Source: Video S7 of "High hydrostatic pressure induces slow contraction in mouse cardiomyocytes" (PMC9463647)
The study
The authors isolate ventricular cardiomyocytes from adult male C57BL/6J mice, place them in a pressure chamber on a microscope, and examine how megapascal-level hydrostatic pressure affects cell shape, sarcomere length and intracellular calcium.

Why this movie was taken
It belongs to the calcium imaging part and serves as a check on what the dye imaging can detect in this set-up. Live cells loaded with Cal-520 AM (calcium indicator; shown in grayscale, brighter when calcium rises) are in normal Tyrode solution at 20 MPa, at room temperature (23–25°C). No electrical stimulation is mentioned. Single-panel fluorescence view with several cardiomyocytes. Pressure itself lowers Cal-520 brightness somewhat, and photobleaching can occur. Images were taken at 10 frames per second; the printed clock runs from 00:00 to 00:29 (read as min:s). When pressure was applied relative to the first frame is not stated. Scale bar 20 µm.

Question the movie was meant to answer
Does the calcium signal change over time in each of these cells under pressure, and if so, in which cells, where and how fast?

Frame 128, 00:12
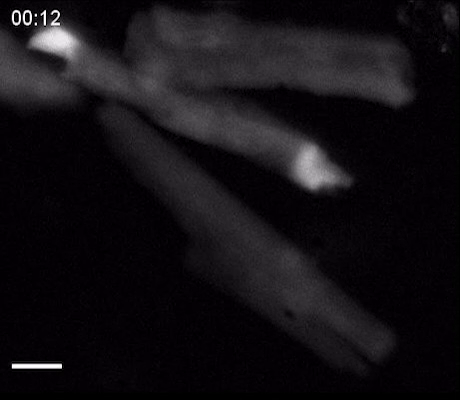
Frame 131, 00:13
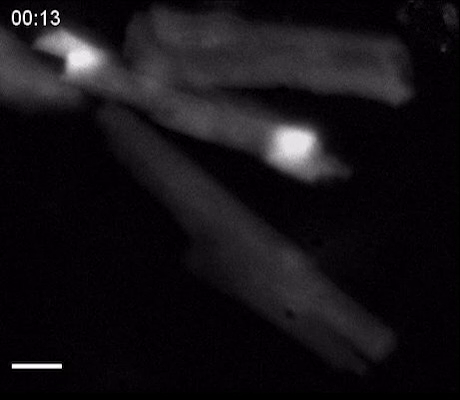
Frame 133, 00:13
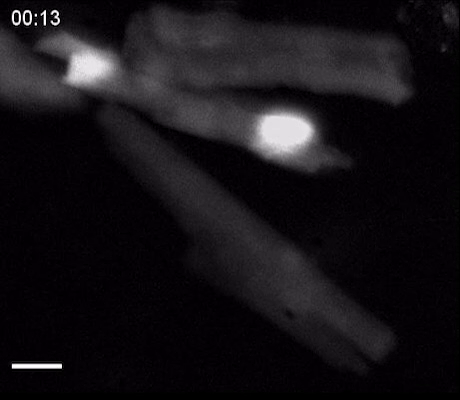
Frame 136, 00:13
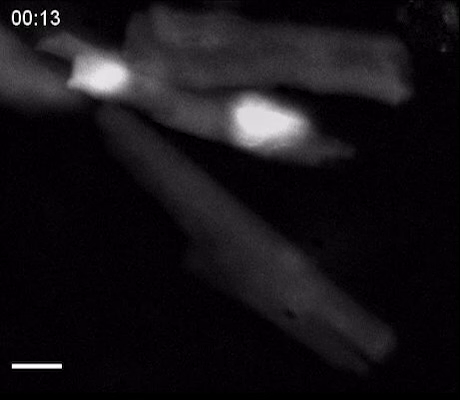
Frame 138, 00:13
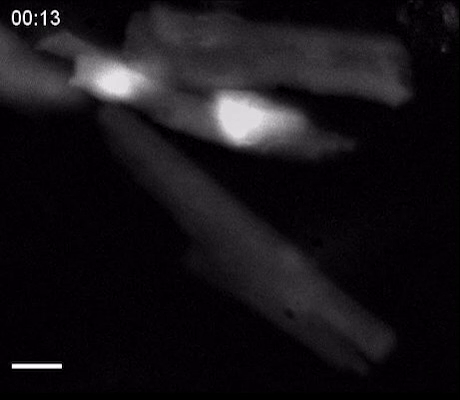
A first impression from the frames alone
The paired calcium waves leave a lasting shortening and a new cell angle after calcium has recovered. Frames: the tapered tip re-extends only partly after the collision, stopping roughly 10 µm short of its pre-wave position (frame 120 against frame 163). It holds there to the end while Cal-520 stays at baseline. The blunt end hardly moves between those times, so much of the difference looks like residual shortening plus a tilt of the axis. Established knowledge: an unloaded myocyte usually returns close to its starting length after a wave. Inference: at 20 MPa a calcium pulse may act as a ratchet, with some cross-bridges or cytoskeletal links formed during the pulse failing to release. The lost length could instead reflect re-adhesion in a new pose or friction with the overlapping cells.

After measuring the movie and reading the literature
Heart cell stays shorter after calcium waves
One mouse heart cell under high pressure, crossed by two colliding calcium waves, ended about 5-6 µm shorter and turned by about 6.5 degrees and stayed so for 14 s, but it was already shrinking under pressure and touching other cells, so the movie cannot say that the calcium pulse itself locked it short.

What cannot be tested comes first: this is one cell (1 of 1 measurable), with no readable sarcomeres, no wave at atmospheric pressure and no pressure release. The cause is therefore inference.

The observation itself stands. Two calcium waves start at opposite ends of the middle myocyte and meet. The cell shortens from 121 to about 103 µm, then re-extends to only 114.7 µm and stays there. Because the blunt-end landmark is weakened by a neighbour touching it, I re-measured with other landmarks and rotating templates: the loss is about 5-6.5 µm (4-5%), against 0-0.5 µm between two pre-wave windows, and the contour shortens as much as the chord, so it is not an in-plane bend. The axis turns from 17.3° to 23.9°. Calcium dye is not raised afterwards. The loss is mostly in the body, not the tapered tail, and about 0.7 µm is regained by the end.

Its meaning is much less certain. All three tracked cells were already contracting slowly, which is the source paper's main result at 20 MPa. The middle cell had lost about 13 µm before the wave, and the two unwaved cells lost 11% and 20% over the movie, neither with such a step. Some 3-5 µm at frame 163 is beyond the cell's own trend, but one of two fits reaches 113.3 µm by frame 300, so the wave may only have brought the cell early to where it was going.

The loss is uneven. Most sits between two marks in the overlapped middle; the distal body keeps only 0-2.5%, although the waves crossed all of it. That speaks against a general failure of cross-bridges to release. The same stretch is where the waves met, so a local effect remains possible. The resting upper cell turned by 3° in the same seconds and stayed turned, which suggests that force passed between cells.

I favour a wave-triggered slip to a shorter pose, in a cell under steady pressure-driven tone and held by contacts (about 45%). A myofilament ratchet is possible (about 20%), as are a local collision effect, sliding or tilt of overlapping parts, and plain continuation.

No other opened movie shows a wave; the 20 MPa calcium movie without waves shortens smoothly. The left-edge cell's tip returned after its own wave, which gives no support, though the cell is cropped. Fig. S7 stops at 14.5 s and plots brightness alone; the text does not mention the residual. The nearest opened work is the source paper, then a skeletal-muscle pressure review. Nine title-and-abstract searches found no direct precedent. It is a lead for an easy experiment, not a result.

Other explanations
1. Myofilament ratchet: pulse-recruited cross-bridges fail to release at 20 MPa (about 20%). For: about 3-5 µm beyond trend at frame 163, stable at non-elevated calcium; pressure prolongs relaxation in skeletal muscle. Against: the waves crossed the whole cell, yet the distal body keeps only about 0-2.5%; the left-edge cell's tip returned; no sarcomere lengths.
2. Local change where the waves met, such as hypercontraction (about 12%). For: waves meet at about 100-115 px along, inside the stretch with most loss. Against: the finest local step is at 120-145 px, it coincides with the overlap, and slow shortening was stepped there too.
3. Telescoping of overlapping objects, or out-of-plane kink or tilt (about 13%). For: steep local displacement, shoulder-and-tail look, overlap. Against: two waves meet within one continuous object and the authors outline one cell; tip stays sharp. In-plane bend is excluded by the contour.
4. Simple continuation of slow contraction, or tracking error (about 10%). For: one fit reaches 113.3 µm by frame 300; notch template weak. Against: the loss appears within 3 s, then stops; 45-frame changes in unwaved cells after frame 165 are at most 2.5 µm and gradual; other landmarks agree.

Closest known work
PMC9463647 (opened, source, nearest): same preparation; calcium-transient-independent, BDM-sensitive slow shortening at 20 MPa with a plateau. Left as new: one cell's fast step to a shorter plateau after its calcium waves.
PMC10003533 (opened at passages): skeletal muscle; pressure potentiates twitches and prolongs relaxation, mostly attributed to calcium release. Differs: isometric force, skeletal, no lasting shortening in the passages read.
PMC13505484 (abstract opening only): diastolic cross-bridges and microtubules in diastolic stiffness of intact mouse myocytes. A possible basis for residual tone; no pressure, no wave.
PMC9013801 and PMC10312908 (abstract openings only): sarcomere length varies within one myocyte; no pressure, no residual after a wave.
Nine searches, which match titles and abstracts only, found no report of a calcium wave stepping a pressurised myocyte to a shorter length.

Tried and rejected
Sarcomere FFT along the cell: no usable peak in this fluorescence. Width as a volume check: +0.8 ± about 0.8 px, not decisive. Single-spot brightness: confounded by tilt and the neighbour entering the spot, replaced by distal-half totals. Repeated frames: none. Stage drift: the lower cell's dark dot is fixed within about 0.5 px after frame 6. Fine local-strain step: partly noisy, since a 1-1.5 px change appears at the same place between frames 160-170 and 280-299, so only the coarse split by landmarks is relied on. Left-edge cell: cropped. First wave at frame 1: overlaps stage shift and fast early shortening, not usable.

